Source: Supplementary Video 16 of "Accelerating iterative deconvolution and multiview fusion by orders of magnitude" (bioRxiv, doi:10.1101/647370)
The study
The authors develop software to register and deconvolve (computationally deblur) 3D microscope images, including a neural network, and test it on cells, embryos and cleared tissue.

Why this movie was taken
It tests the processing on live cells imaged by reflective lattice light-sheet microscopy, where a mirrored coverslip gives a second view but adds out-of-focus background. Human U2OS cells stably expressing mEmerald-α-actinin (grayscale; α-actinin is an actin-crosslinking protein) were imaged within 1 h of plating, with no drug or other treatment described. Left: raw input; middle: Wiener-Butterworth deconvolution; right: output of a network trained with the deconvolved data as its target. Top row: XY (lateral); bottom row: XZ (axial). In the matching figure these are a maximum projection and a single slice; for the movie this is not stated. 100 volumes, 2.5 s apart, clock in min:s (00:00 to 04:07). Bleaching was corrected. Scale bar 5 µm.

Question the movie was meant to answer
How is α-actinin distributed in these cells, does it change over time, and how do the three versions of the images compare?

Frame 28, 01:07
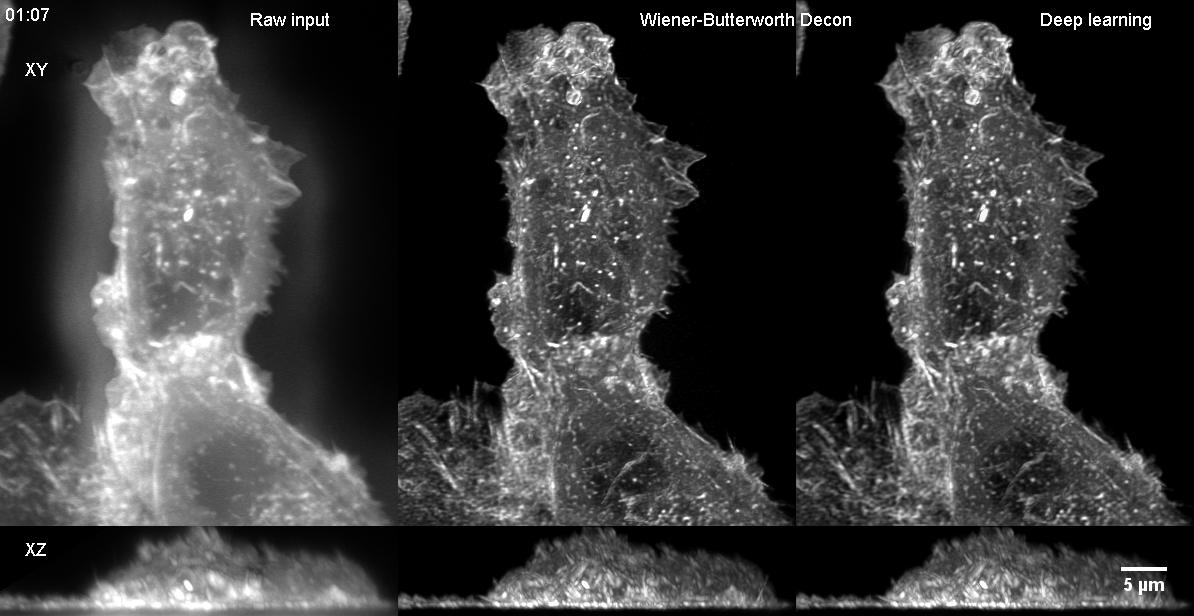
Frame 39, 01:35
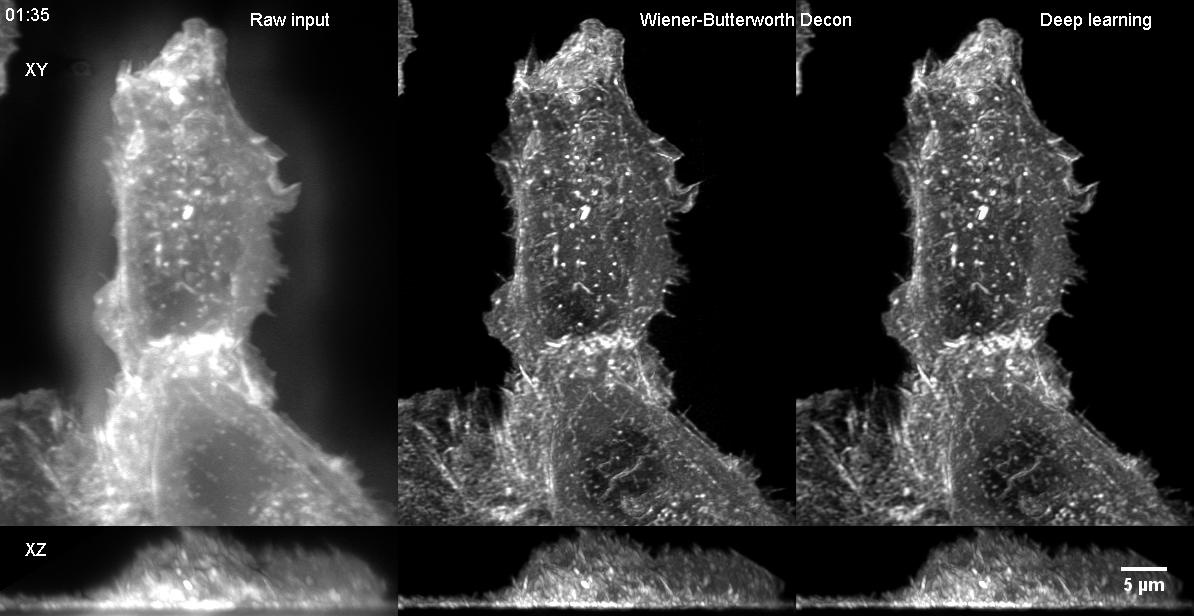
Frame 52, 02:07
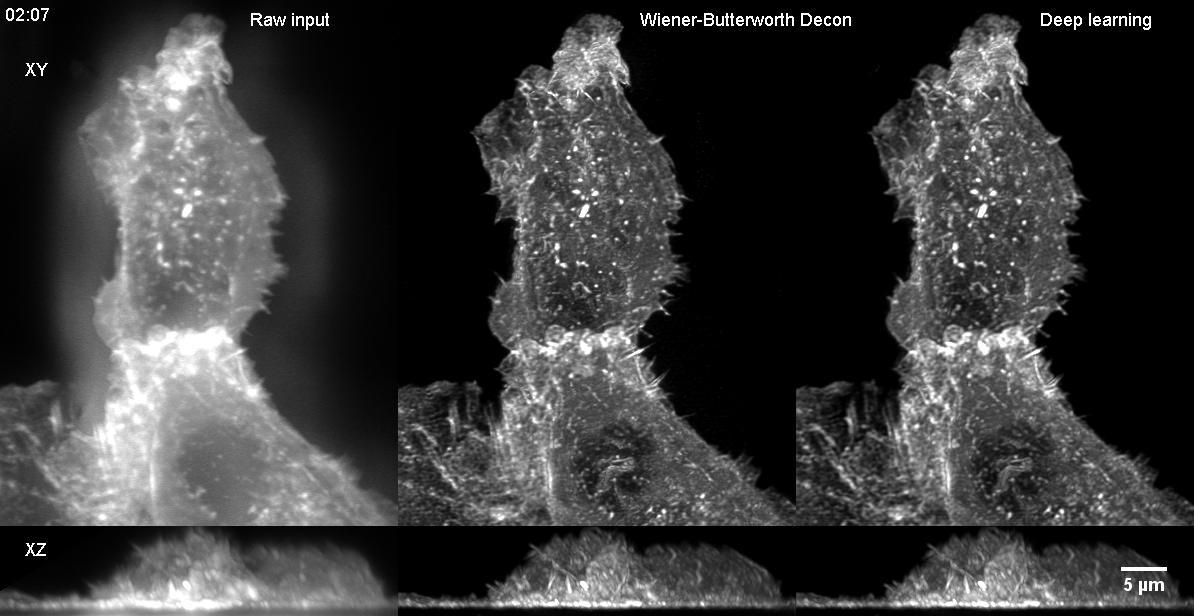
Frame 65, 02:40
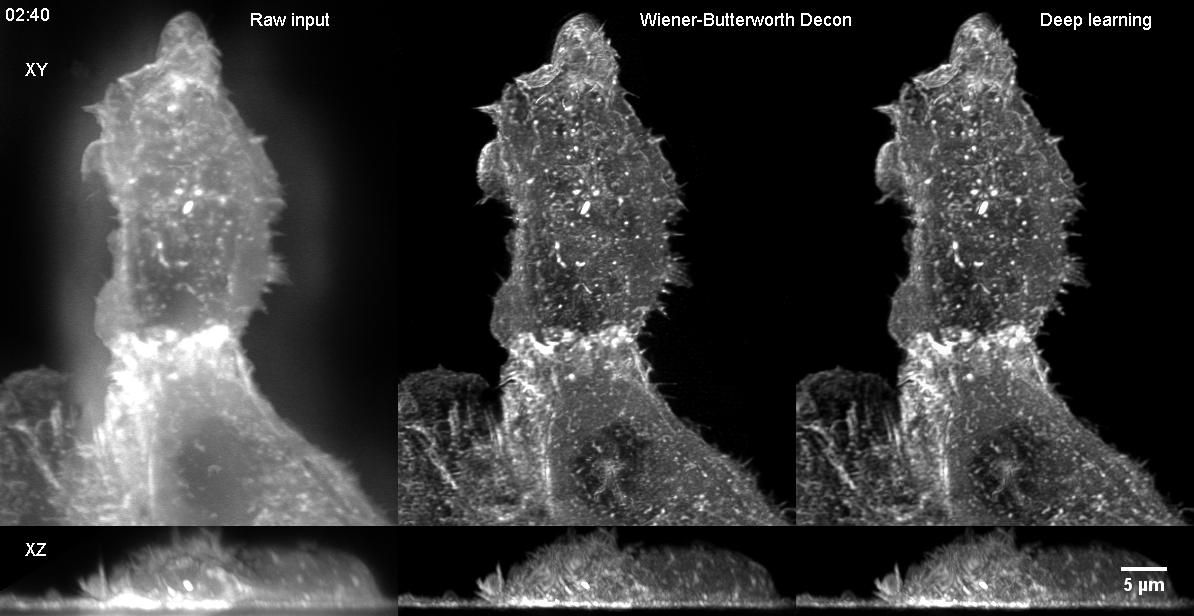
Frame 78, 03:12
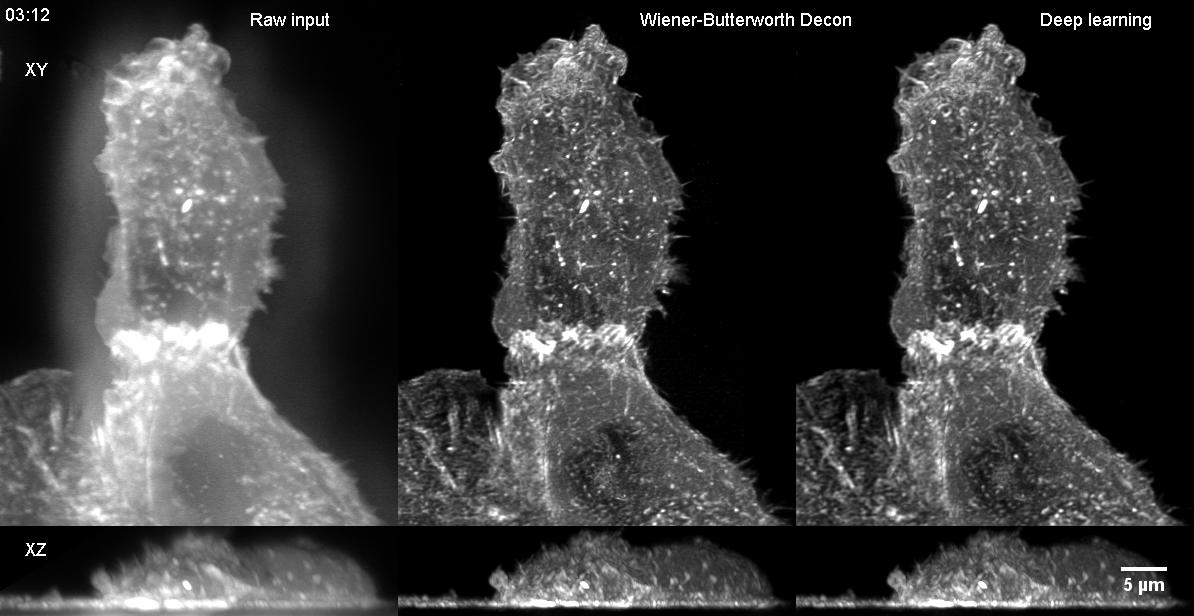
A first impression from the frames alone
Filament, folded cluster and star confined to the dark oval may be an intranuclear or nuclear-surface actin assembly, not a cortical star. Frames: in both processed views a thin filament appears over the dark oval, lengthens, folds, opens into a radial array and disperses in about two minutes. It stays within the oval, and only a small crescent at its core is visible in the raw view. Established knowledge: transient nuclear actin filaments have been reported during cell spreading, and α-actinin family members can bundle nuclear actin. Inference: a buckling filament confined by the nucleus would stay inside the oval, an option the notes did not consider. Dorsal folds, a cortical Arp2/3-built star or deconvolution of weak background remain equally possible. The network is not independent evidence because it was trained on the deconvolved data.

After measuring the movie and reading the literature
Star of α-actinin is probably surface, not nuclear
In one cell, a thin line of α-actinin over the nucleus lengthens, folds into a hairpin, gathers into a star and fades over about three minutes; indirect height estimates favour the cell's upper surface over the inside of the nucleus, but do not settle it.

This concerns one event in one cell. The decisive test, tracing the filament in the original volumes against a nuclear-envelope marker, could not be run.

The event is real in the processed images. Over the dark oval of the lower cell, short strands (f2-12) give a line by f14-16, a long filament by f20 and a roughly 12 µm filament at f31-33; it folds into a hairpin (f44-52), gathers into a star with trailing arms (f54-66) and fades by f74-80. Core contrast peaks at f56. The first reader's start at f26 is late. At f30-34 the upper end appears to continue about 3 µm past the oval, but that part is not distinguishable from cytoplasmic texture, so confinement is undecided.

Why does it look nuclear? Both views are maximum projections. The nucleus excludes α-actinin, so it makes a dark window through which weak dorsal or ventral structures show. Lying inside the oval says little about depth.

Depth was estimated by matching changes in XY to rows in XZ. In the filament and star phases (2 of 4 time windows) the match lies near row 560, about 5 µm above the coverslip, above time-shifted controls; the ventral junction maps correctly to the coverslip rows. Local windows agree in 5 of 8 and 6 of 8 cases, and the star's rise and fall fits rows 556-559 best, r = 0.82. Against this, the hairpin and late windows fail, the band containing the star peaks near the coverslip (row 598), and the star curve also matches lower rows and the window to its left. The XZ panel overlaps two cells, so the evidence is suggestive.

The paper's figures help with a neighbour only. Fig. S3.6, at 3.5 µm, shows a line at the left of this oval lying outside the cell border, and the Fig. 4f slice shows a protrusion leaving the dorsal surface above a dark nucleus. Both are from about frame 3. Traditional deconvolution shows that neighbour too. The raw projection does not convincingly show the main filament and shows the star core only faintly.

I favour a dorsal fold or filopodium that folds and gathers into a star (about 72%). A nuclear-envelope (10%) or ventral (9%) position remains possible; an intranuclear bundle is unlikely (4%) but not excluded. The cause of folding is untested. Apical actin stars, buckling filopodia and transient nuclear actin are all known; what may be new is the single line-to-star sequence, which the parts of the paper read do not describe.

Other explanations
(1) Upper nuclear envelope or perinuclear actin cap, about 10%. For: dorsal cytoplasm over the nucleus is only about 0.5 µm thick in Fig. 4f (read off), so height cannot separate the two. Against: apparent run past the oval at f30-34, which is not significant; neighbour line is extracellular-facing.
(2) Ventral structure, about 9%. For: the star band peaks at row 598 (r=0.41), and the star curve has weaker matches at low rows. Against: filament-phase and star-phase matches near row 560 above null; the raw panel, where near-coverslip dots are bright, does not show the filament.
(3) Intranuclear bundle (the first reader's idea), about 4%. For: nuclear F-actin during spreading and α-actinin-4 bundling are cited in PMC10885181; confinement is not refuted. Against: height estimate near the top of the cell; nucleus dark in both depth sections, though only at about f3.
(4) Deconvolution artefact, about 5%. For: filament not convincingly seen in raw XY. Against: continuous shape change over 50+ frames; star core visible as a crescent in raw at f60-66; traditional deconvolution also shows the neighbouring line, though not the main filament.

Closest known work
Nearest: PMC5316839 (passages opened): vortices, stars and asters of cortical actin in adhering HeLa cells, stars also on the apical side by SEM. Same: star-like cortical actin during adhesion. Left as possibly new: in one U2OS cell, one α-actinin line folding into a hairpin and then a star; not found in the passages read.
PMC8960877 (passages opened): filopodia bend, buckle and coil within minutes. Differs: free or collagen-embedded filopodia, Lifeact; no star seen in the passages read.
PMC8355319 (passages opened): lattice light-sheet of dorsal ruffles in macrophages, some collapsing back into the surface. Differs in cell type and marker.
PMC10885181 (passages opened): review; transient nuclear F-actin on spreading in NIH3T3 (Plessner 2015), and a reference title on postmitotic nuclear F-actin bundling by α-actinin 4 (Krippner 2020). Originals PMC4416828 and PMC7645226 could not be opened.
PMC8042924 (abstract only): Rac1-driven dorsal ruffles by lattice light-sheet.

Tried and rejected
Outside-oval contrast against 400 random segments: 16.2 versus 95th percentile 24, not significant. Shifted-path null: above all seven shifts at f31 (25.0 vs maximum 20.5), not at f33 (23.7 vs 24.8). Raw averaging to find the filament: not seen. Direct sight in high-passed XZ: too crowded. Upper-nucleus ventral dots as depth control: failed; junction and right-hand periphery worked. Depth match at f36-56 and f70-99: not above null. Band test: star band peaks at row 598, not 560. Star curve against XZ: best at rows 556-559 but also positive lower and in the left-hand window. XZ difference image of the star: mixed. Not possible here: z tracing in original volumes, another deconvolution of this time range, nuclear and membrane markers.

